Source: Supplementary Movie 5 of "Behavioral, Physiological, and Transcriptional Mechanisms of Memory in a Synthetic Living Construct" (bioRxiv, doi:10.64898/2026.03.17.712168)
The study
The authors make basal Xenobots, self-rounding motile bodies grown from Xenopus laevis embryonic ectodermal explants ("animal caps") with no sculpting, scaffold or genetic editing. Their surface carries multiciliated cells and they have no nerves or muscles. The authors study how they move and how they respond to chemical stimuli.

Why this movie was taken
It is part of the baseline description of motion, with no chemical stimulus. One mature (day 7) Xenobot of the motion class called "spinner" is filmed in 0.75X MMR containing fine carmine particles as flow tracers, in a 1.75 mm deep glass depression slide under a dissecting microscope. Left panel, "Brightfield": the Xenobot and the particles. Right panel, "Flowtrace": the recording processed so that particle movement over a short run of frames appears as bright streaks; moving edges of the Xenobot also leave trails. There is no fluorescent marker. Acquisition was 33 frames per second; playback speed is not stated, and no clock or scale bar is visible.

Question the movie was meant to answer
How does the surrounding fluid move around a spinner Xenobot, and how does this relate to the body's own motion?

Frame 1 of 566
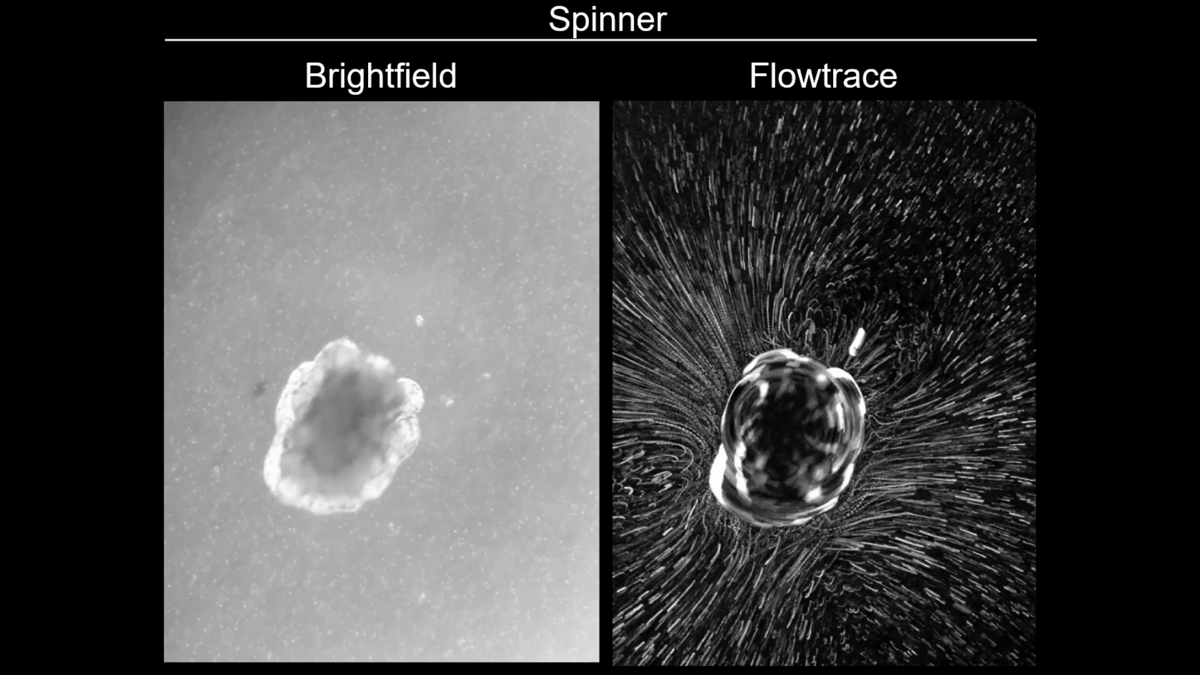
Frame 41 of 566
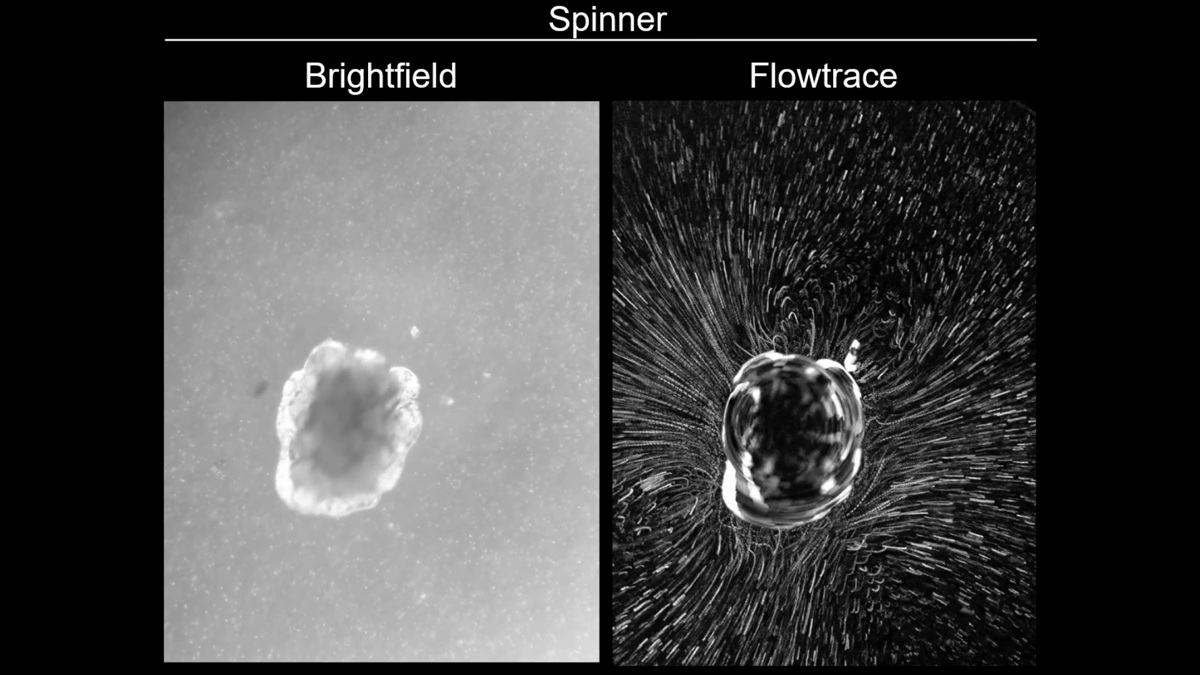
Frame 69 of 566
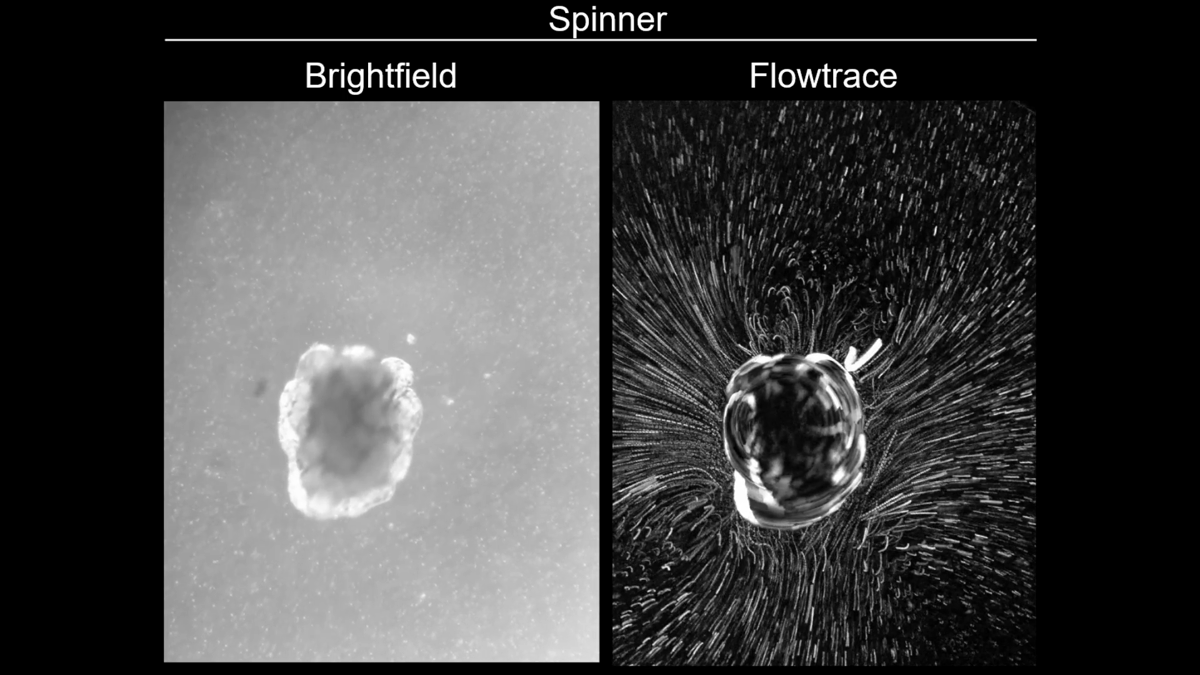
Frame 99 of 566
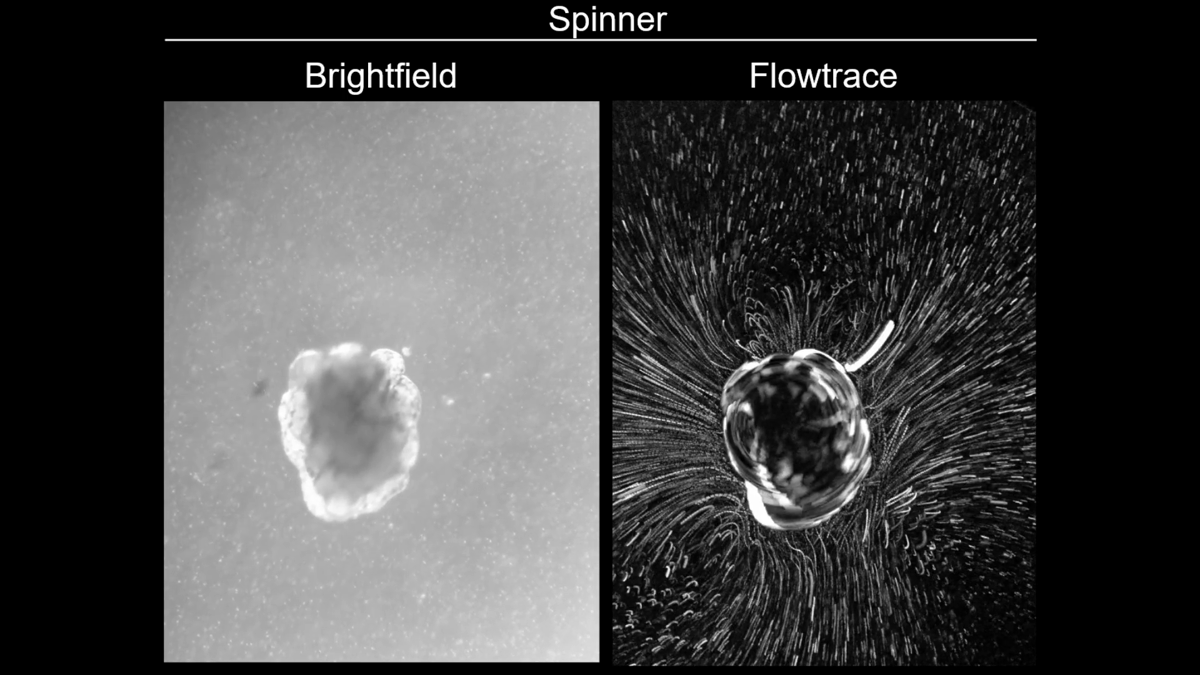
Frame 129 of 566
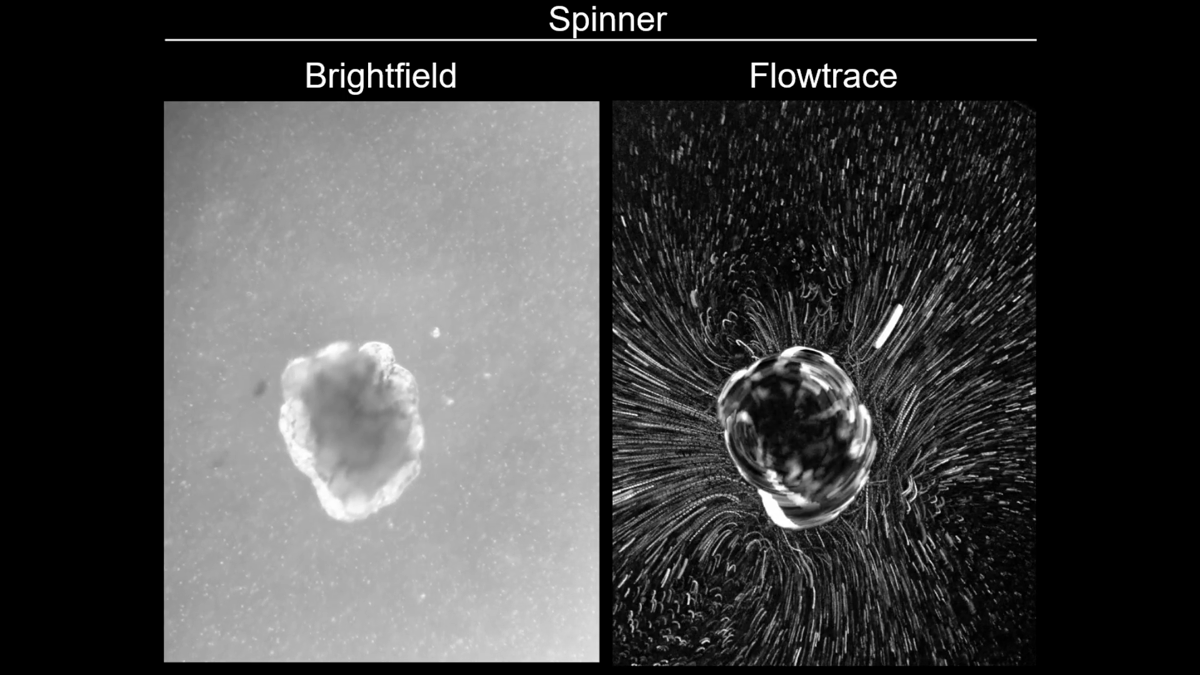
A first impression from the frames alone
A rotating four-sector flow (two outflows, two inflows) turns with the tissue with little net swirl. Frames: outflow flanks, inflow ends and the eddies between them follow the tissue through about 0.6 of a turn to within a few degrees, while mean swirl is about a tenth of the tissue-edge speed. Established knowledge: a freely suspended self-driven body has little net external torque, so weak long-range swirl is expected. Inference: pumping domains fixed in the epithelium generate a strong force-dipole-like flow that is invisible in the body's path. A spinner is therefore not a small stirrer dragging fluid round, but a radial pump that sweeps its jets through the fluid. This goes beyond the background, which says nothing about the form of the flow.

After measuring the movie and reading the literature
Spinning Xenobot carries a turning two-jet flow
In the one spinner measured, a slowly turning ball of frog skin pushes water out on two sides and draws it in on the other two, this pattern turns with the tissue, and the water is dragged round only weakly.

Tests this claim needs and lacks come first: a second spinner, flow in other planes, and cilia maps of the same body. None is available in this recording. Everything below rests on one spinner and about 0.6 of a turn. Of two other bodies measured, a rotator and an arcer, none showed a steady four-sector pattern (0 of 2), and the fast-turning body in Movie 14 could not be measured.

Within that limit the observation is firm. Velocimetry on the raw brightfield particles gives two outflow and two inflow sectors in 32 of 33 overlapping windows. They turn with the tissue, slope 0.98, scatter 2.4-2.7 degrees, over about 200 degrees. Averaging in the body's frame keeps 94-96% of the radial variance; averaging in the dish frame keeps 22-26%, within what random rotations give. A fixed current is excluded as the main source.

Swirl is weak but real: 0.062 px/frame at 1.5 radii, 11% of edge speed. A driven ball's swirl also falls with distance, so the fair ratio is about 25% at 1.5 radii and 37% at 2 radii in open fluid. With a floor one radius below the centre, an assumption, it becomes about 32% and 58%. The method recovers such swirl in synthetic particles. So the deficit is real near the body and less secure farther out, and floor screening explains part of it.

The interpretation is only partly supported. In-plane inflow is a third of outflow, near the 0.34 of an outward-pushing dipole lying in the plane; average sector widths also match. But decay is shallower than ideal, the m=0 to m=2 ratio drifts with distance, and the one-sided part decays as if a net force acted. Floor contact is likely, so 'freely suspended' is not established. The pump is also not wholly invisible in the path: the centre follows an arc of radius 0.2 body radii as the body turns, although its heading, 111 degrees from the one-sided outflow, is not simple recoil. That ciliary domains are the cause is plausible and untested.

The paper reports two opposing thrusts, one dominant, with patterns that stay in place, and plots them in Figure 2B. In what I read it does not give the inflows, tissue-locked rotation, swirl or imbalance; it marks the other two regions as minimal flow. The nearest paper opened, on Volvox squirmers, makes weak swirl expected for a torque-free spinner. What is left is a measured description of one body: a modest new case of a known kind.

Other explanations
1. Fixed dish current, drift or convection as main source: rejected; dish-frame average keeps no more than random rotations. ~2%. A small slow-decaying swirl could still come from it.
2. Flowtrace or PIV artefact: rejected; brightfield particles used, synthetic flows recovered, authors' own PIV shows the same two thrusts. ~2%.
3. Passive displacement by the turning elongated outline: m=2 radial speed 0.84 px/frame at 1.3R exceeds edge speed 0.556, so it cannot be the main source. ~3%.
4. Pumping by a body held or rubbed by the glass floor: FOR: m1 ~ r^-0.7, residual swirl, net in-plane outflow, shallow decay. AGAINST: the body does turn and drift. ~45% as substantial contributor; not exclusive with tissue-locked pumping.
5. Floor screening, not torque balance, lowers the swirl: by my estimate it accounts for about 20% of the open-fluid reference at 1.5R and 35% at 2R; partial cause, likely.
6. This 'spinner' is a tight rotator: FOR: 0.2R arc. Only about half an orbit was filmed, so a curved drift is not excluded.

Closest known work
Nearest opened: PMC5070036, Squirmers with swirl, Volvox (passages). Same: a self-driven spinning sphere modelled with zero net force and torque. Differs: axisymmetric, spinning about its swimming axis; here two unequal jets lie across the spin axis and sweep round.
PMC7017328, Stentor ciliary flows (opened): PIV of ciliary jets and double vortices on held cells that do not spin.
PMC12467051, AggreBots (opened), and PMC10811512, Anthrobots (opened): cilia distribution related to turning and circling; the passages returned contain no rotating flow map.
Abstract only: PMC7616087 (Xenopus multiciliated cells act as local forces), PMC11870595 (ciliary domains in brain ventricles), PMC12015265 (basal Xenobots).
Left as new: the measured tissue-locked four-sector flow, its weak swirl and its in-plane imbalance, in one Xenobot. The source paper already holds the two thrusts and their constancy. My searches covered only open PubMed Central papers.

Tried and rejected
Needed but not possible here: a second spinner in brightfield, flow in other planes (side view), cilia or basal-body maps of this body, height above the floor, real units (no scale bar or playback rate).
Failed: PIV on flowtrace streaks correlated only 0.70 (slope 0.73) with brightfield PIV, so Movies 13 and 14 were not scored. Movie 14 (-ATP) segmentation was wrong (R 40-56 px) and its rotation estimate inconsistent: discarded. Movie 9 automatic mask failed (R 34) and was redone by eye, approximate. Movie 7 rings covered 74-100%; its small swirl was at several times opposite in sense to the body's turning.
Came out against: simple jet recoil. Heading lies 111 deg from the m=1 outflow direction, not 180 (resultant length 0.95), so the one-sided flow in the plane does not by itself explain the drift.

